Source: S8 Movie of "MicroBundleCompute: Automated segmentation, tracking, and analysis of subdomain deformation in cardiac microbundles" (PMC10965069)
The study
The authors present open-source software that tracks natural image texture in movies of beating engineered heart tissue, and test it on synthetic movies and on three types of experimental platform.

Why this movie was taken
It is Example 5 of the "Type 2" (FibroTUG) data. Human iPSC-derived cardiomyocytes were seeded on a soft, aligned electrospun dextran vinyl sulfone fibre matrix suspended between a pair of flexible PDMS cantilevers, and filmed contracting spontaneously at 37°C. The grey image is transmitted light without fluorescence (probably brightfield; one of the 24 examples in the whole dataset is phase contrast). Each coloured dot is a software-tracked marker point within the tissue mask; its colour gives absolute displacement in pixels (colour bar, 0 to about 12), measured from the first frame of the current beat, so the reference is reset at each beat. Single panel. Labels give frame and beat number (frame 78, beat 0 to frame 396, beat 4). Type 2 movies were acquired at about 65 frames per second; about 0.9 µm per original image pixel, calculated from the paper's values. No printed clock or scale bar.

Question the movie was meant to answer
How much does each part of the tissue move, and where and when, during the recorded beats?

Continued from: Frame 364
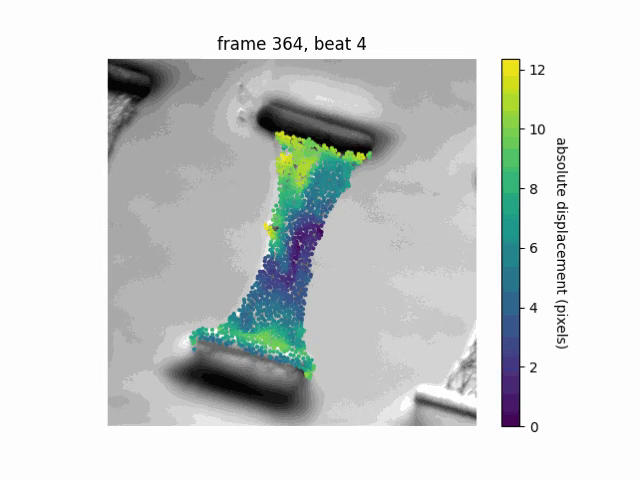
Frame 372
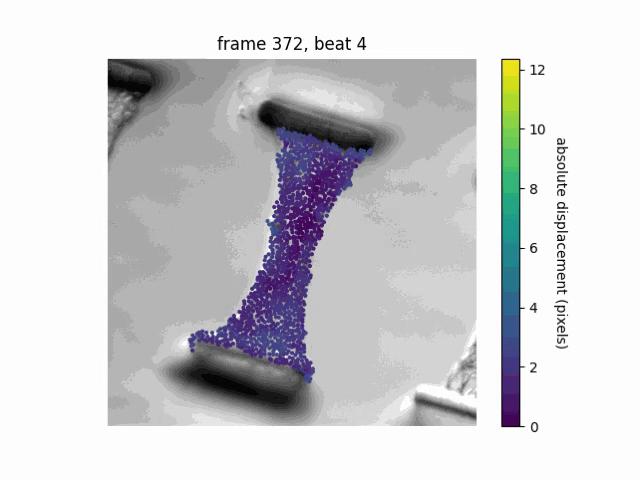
The cardiomyocytes pass their fifth peak and relax. Tissue at the upper post holds near 10–11 pixels through frame 365, slips about a pixel by 367, then falls through 6–7 at frame 369 to 2–3 by 372, at roughly 85–90 µm/s. Calcium is probably being cleared while cross-bridges detach and the posts recoil. This again comes 64 frames after beat 3, so relaxation shows no sign of slowing.

The two uneven regions behave differently. The less mobile flank below the upper post falls almost in step with the upper end and keeps 55–60% of its motion all the way down, whereas early in the rise it had only about 40%. Its motion therefore depends on more than load, as with force that builds slowly there or viscous drag during loading. The lower half moves late going up and retreats later still, by about 25 ms. That fits a slightly slower local twitch or viscous drag; conduction takes too little time.

The waist tuft falls smoothly with its neighbours, which makes my suggestion of poor tracking less likely.

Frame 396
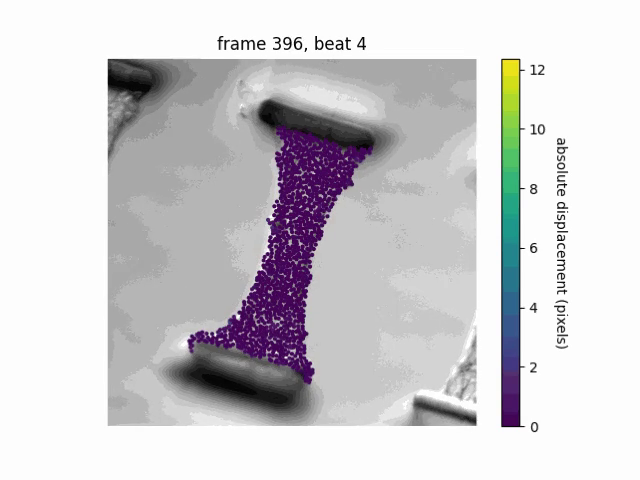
The cardiomyocytes finish relaxing from beat 4 and the bundle returns to diastole for the fifth time. The 2–3 pixels left at both posts fall to about 1 or less within 60 ms and to almost nothing by frame 380, probably as the last cross-bridges detach and the nearly straight posts have little recoil left to give. No region twitches for the next quarter second, so there is again no sign of an aftercontraction. At the steady interval of about 64 frames, the next beat would not be due until about frame 418.

Almost the whole bundle is back at its beat 4 reference, and the posts stand where they stood before beat 0, so their deflection is recovered without visible slip. A few isolated points on the free edges, including the waist tuft, seem to keep a small offset while their neighbours reach zero, and some markers along the lower post's edge have shifted slightly over the five beats although the post has not. Tracking error at the tuft is therefore more plausible than I said at frame 372, though loosely attached cells could also settle late.

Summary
This microbundle of human iPSC-derived cardiomyocytes works against springs: aligned cells shorten, bending two cantilevers, and stored elastic energy helps re-lengthen them. Calcium release and gap-junction conduction normally start and coordinate such beats; neither is imaged here.

Over about 4.9 s (frames 78–396), the bundle beat five times. Onsets, seen near frames 98–101, 162–165, 226–229, 290–293 and 354–357, came about 64 frames (1 s) apart. In each beat, both ends drew inward for 0.15–0.2 s, held peak briefly, then fell to 2–3 pixels or less within about 0.1 s. Peak re-lengthening, near 100 µm/s, was faster than most of the shortening. Calcium removal and cross-bridge detachment probably let the posts recoil. Movement lasted about 0.4 s, followed by half a second of quiet diastole in the complete cycles. Two neighbouring bundles, partly visible at the corners, beat in step with it.

Peak displacement and timing barely changed between beats, with no visible alternans, fatigue or aftercontraction. Almost all tissue recovered before each reference reset.

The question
The movie answers this clearly for displacement size, place and timing, but only partly for contraction. At peak (frames 109–111, 172–175, 236–237, 300–301, 364–365), tissue at the upper post moves 10–11 pixels (9–10 µm) and tissue just inside the lower post 8–9, about 4% of the bundle's length in all. The less mobile flank below the upper post moves 5–6, the middle of the lower post edge about 5, and a slanting waist strip stays near zero. Frame 236 shows this best; frames 165 and 308 show rise and fall; frame 396 shows recovery. Absolute displacement lacks direction and includes passive carriage. The authors' strain movie of the same recording places the strongest shortening, about 11%, on the leading flank just below the waist tuft, while the flank above it is carried almost as a block. Strain still cannot show which cells generate force, and five beats cannot establish long-term stability.

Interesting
1. The two flanks move unequally, and the less mobile one takes about 40% of the upper-end motion early in the rise but about 60% throughout the fall. Slower-building force or viscous drag could do this; slack that depends on load alone should look the same both ways. The pattern is certain, the cause is not. Fibre and sarcomere staining, and stretching after blebbistatin, would separate active from passive differences.

2. The lower half rises about 15 ms late and retreats about 25 ms late, which a slower local twitch or drag could explain; confidence is good. Tissue inside the lower post also outruns the middle of its outer edge, but a compliant attachment is less certain, because some edge markers drift while the post returns. Tracking fluorescent beads alongside calcium imaging, at higher frame rate, would test both.

3. Three separate bundles share one rhythm, down to beat-to-beat changes of under a frame. One neighbour starts within a frame of this bundle; the other starts about 30 ms later and relaxes about 70 ms later. The synchrony is clear, its cause is not: a bridge of cells or fibres, pulling through the device, or an outside stimulus could do it. In another recording from this platform (Example 3), a neighbour beats out of step with the tracked bundle, so the platform does not always impose it. Longer, wider recordings, then arresting or cutting off one bundle, would test this.

